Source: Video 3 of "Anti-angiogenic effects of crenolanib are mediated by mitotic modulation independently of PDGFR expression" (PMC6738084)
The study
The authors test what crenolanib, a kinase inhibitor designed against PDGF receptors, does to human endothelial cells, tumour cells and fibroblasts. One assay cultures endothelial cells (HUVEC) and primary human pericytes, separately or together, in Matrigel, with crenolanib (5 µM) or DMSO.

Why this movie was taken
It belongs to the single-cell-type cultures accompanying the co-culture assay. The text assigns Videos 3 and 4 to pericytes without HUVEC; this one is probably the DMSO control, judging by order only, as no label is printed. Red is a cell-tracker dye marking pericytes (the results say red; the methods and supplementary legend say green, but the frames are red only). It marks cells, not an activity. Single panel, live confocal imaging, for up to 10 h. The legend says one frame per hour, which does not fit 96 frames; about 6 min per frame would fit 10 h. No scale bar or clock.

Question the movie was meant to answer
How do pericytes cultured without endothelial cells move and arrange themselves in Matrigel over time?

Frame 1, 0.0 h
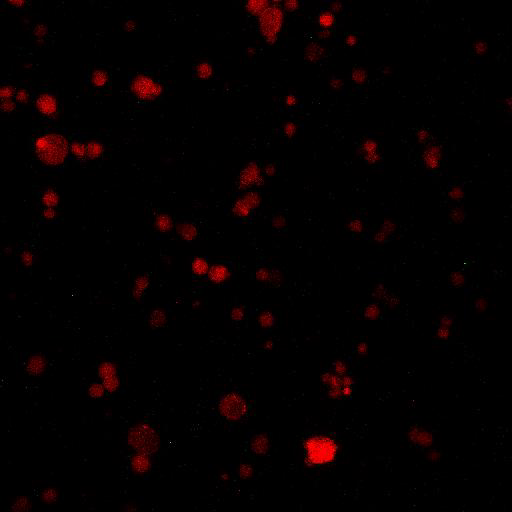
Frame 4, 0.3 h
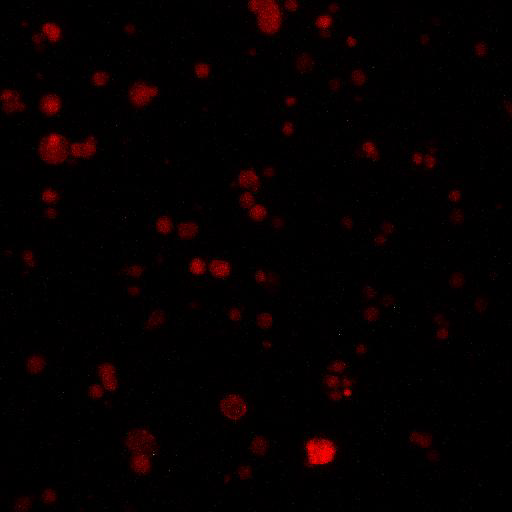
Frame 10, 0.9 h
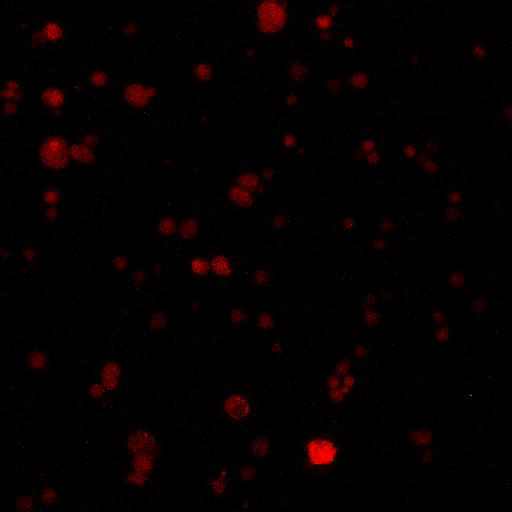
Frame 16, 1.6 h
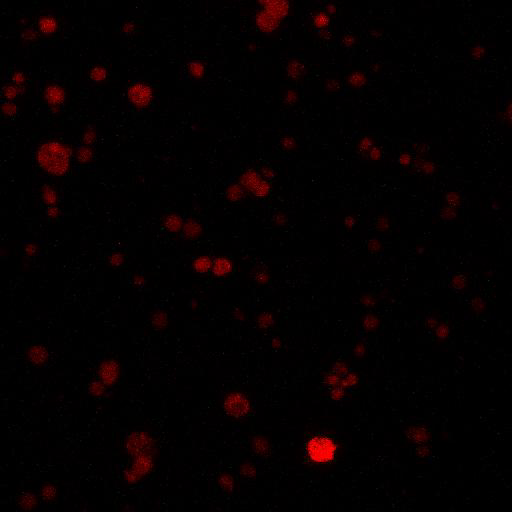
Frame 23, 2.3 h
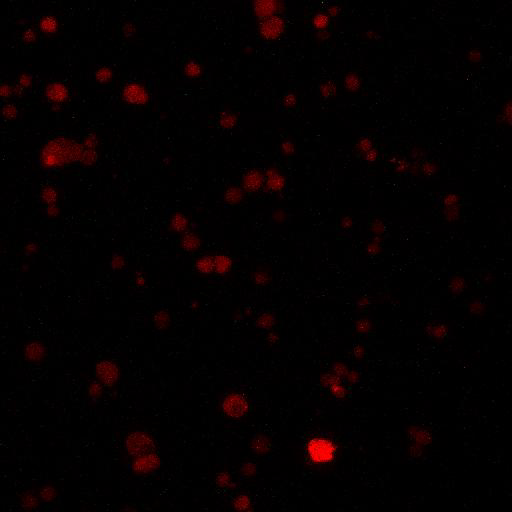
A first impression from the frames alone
The small bright satellite changes from broad circling to confinement in one sector. Early on the satellite moves from the upper face to the inner side (about 2.0 h), the underside (2.2-2.3 h) and the outer side (2.5 h), covering much of the circumference in well under an hour. From about 3 h, after the body has taken in its two neighbours, it is seen only on the outer flank, the upper side or the face between them, moving back and forth. It never again appears on the inner or lower side in the sampled frames. Inference: the early part resembles rotation of the whole body or crawling round it. The later restriction could mean that the merged cells stopped the rotation, that the satellite became tethered to one patch, or that it is confined by a pocket of gel. The notes describe its repeated moves but not this change of regime.

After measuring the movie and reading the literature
One quick swing between two long pauses
A small bright spot on a clump of pericytes stayed on one side, swung about two-thirds of the way round once in roughly half an hour, and then kept to one side for the remaining hours, so there was one brief swing and no long circling phase.

What is missing comes first: the cause of the motion was not tested, the test for whole-clump rotation proved weak, and there is one spot, one clump and one event.

In this culture of pericytes alone, rounded cells and small clumps drift and touch in Matrigel. The largest clump carries a very bright small spot, perhaps a cell or a fragment. The first reader saw it circle early and become restricted later.

Tracking all 96 frames gives a different sequence. In 18 of 18 opening frames the spot already sits on the upper or upper-left side. It then makes one clockwise sweep of about 250 degrees in six frames. In 73 of 73 frames afterwards it lies between 83 and 190 degrees, and it never revisits the inner or lower side. So 'never again' is right, but the broad circling regime is one excursion between two pauses. None of 10,000 resampled tracks in any of six settings reproduced so large a turn. Jitter is the same before and after. The outline threshold makes little difference, and holding the centre fixed makes the sweep larger, so centroid movement does not create it. Two weaknesses remain: at frames 18-19 the spot is barely brighter than the next peak, and late in the sweep its angle depends on the chosen centre.

The later restriction is less striking. Displacement levels off, but a random walk would stay within such a sector 4-12% of the time, and three joined pairs in the same field stay within 40-105 degrees over the same frames. None of those three made a comparable sweep. They are not small spots on a large clump, so they are imperfect comparisons.

The clump bulges and then stretches to its right-hand neighbours near frames 23-24, and the spot ends on the opposite side. Displacement during this reshaping is my best guess, at about 40%. Against it, the sweep starts before that contact, and signal shows no clean uptake before the sweep. Rotation remains a serious rival: texture turned with the spot in frames 1-5, agreed in only two of six sweep steps, and the method recovered imposed rotation in only 47 of 70 real frame pairs. Crawling cannot be tested without depth.

The paper says only that pericytes alone do not form cords; the picture of Supplementary Fig. 3 could not be opened. In Videos 4 and 6, neither measured object repeats the sequence, though a green group in Video 6 also shifted fast. The nearest opened paper reports rotating salivary clusters in gel. This is a small, single case of a known kind of motion.

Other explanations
1. Brief rotation of the whole clump that then stopped (about 25%). For: in f1-5 the masked body texture turns -81 deg in total against -73 for the spot (leakage of spot glow past the mask is possible). Against: in the sweep texture agrees with the spot within 20 deg in 2 of 6 steps. But agreement outside it is only 48 of 89 steps, and imposed 60 deg rotations on real consecutive frames were recovered in 47 of 70 (11 of 12 in f6-17), so the test is weak and out-of-plane tumbling is untested (no z-stack).
2. Active crawling in one bout (about 15%). For: steps near 10 px/frame. Against: no front resolved. Untestable here.
3. Identity mix-up at f18-19 (about 10%). The two brightest peaks are nearly equal at f18. From f19-20 onward the path is continuous.
4. Late sector is only a random walk (about 5% for the whole account). Range p=0.04-0.12; plateau speaks against.
5. Tether or gel pocket: a spot fixed in the laboratory frame predicts an angular SD of 15 deg against 30 observed, so a rigid pocket is insufficient. A loose tether was not testable.
The remaining 5% is unassigned.

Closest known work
Nearest: PMC6843075 (opened passages). Salivary progenitor clusters in hyaluronate gel rotate as units, 0.28 rev/h (n=49), beta1-integrin dependent; it also cites revolving mammary acini and MDCK cysts in Matrigel. Same: small clusters in gel, angle over time. Differs: coordinated rotation of smooth whole structures; here one 250 deg move in about 0.6 h (assumed time).
PMC7387529 (opened passages): in fusion of epithelial and mesenchymal spheroids, cells are proposed to migrate over the dense mesenchymal surface. Differs: heterotypic, no single-cell angle.
PMC4686989 (opened passages): model of coherent rotation under confinement; related in kind.
PMC9803321 (opened passages): doublet mechanics model; no matching event.
Left as new: only the description of one sweep-and-hold on one pericyte clump.

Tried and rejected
- Change in jitter: none (14.3 vs 13.5 deg/frame).
- Centroid shift as the source of the sweep: rejected; a fixed centre gives 279-286 deg. My earlier statement that the shift adds to the sweep was wrong.
- Texture test as proof against rotation: withdrawn; the synthetic control (20/20) was too easy, real-frame control 47/70.
- 'Four touching pairs': narrowed to three (joined 81, 95, 86 of 96 frames).
- Early absorption of the first neighbour: not secured by signal.
- Segmentation threshold: result stable.
- Rigid gel pocket: insufficient.
- First crop cut the body; replaced by a check. Ten title/abstract searches found no matching report.

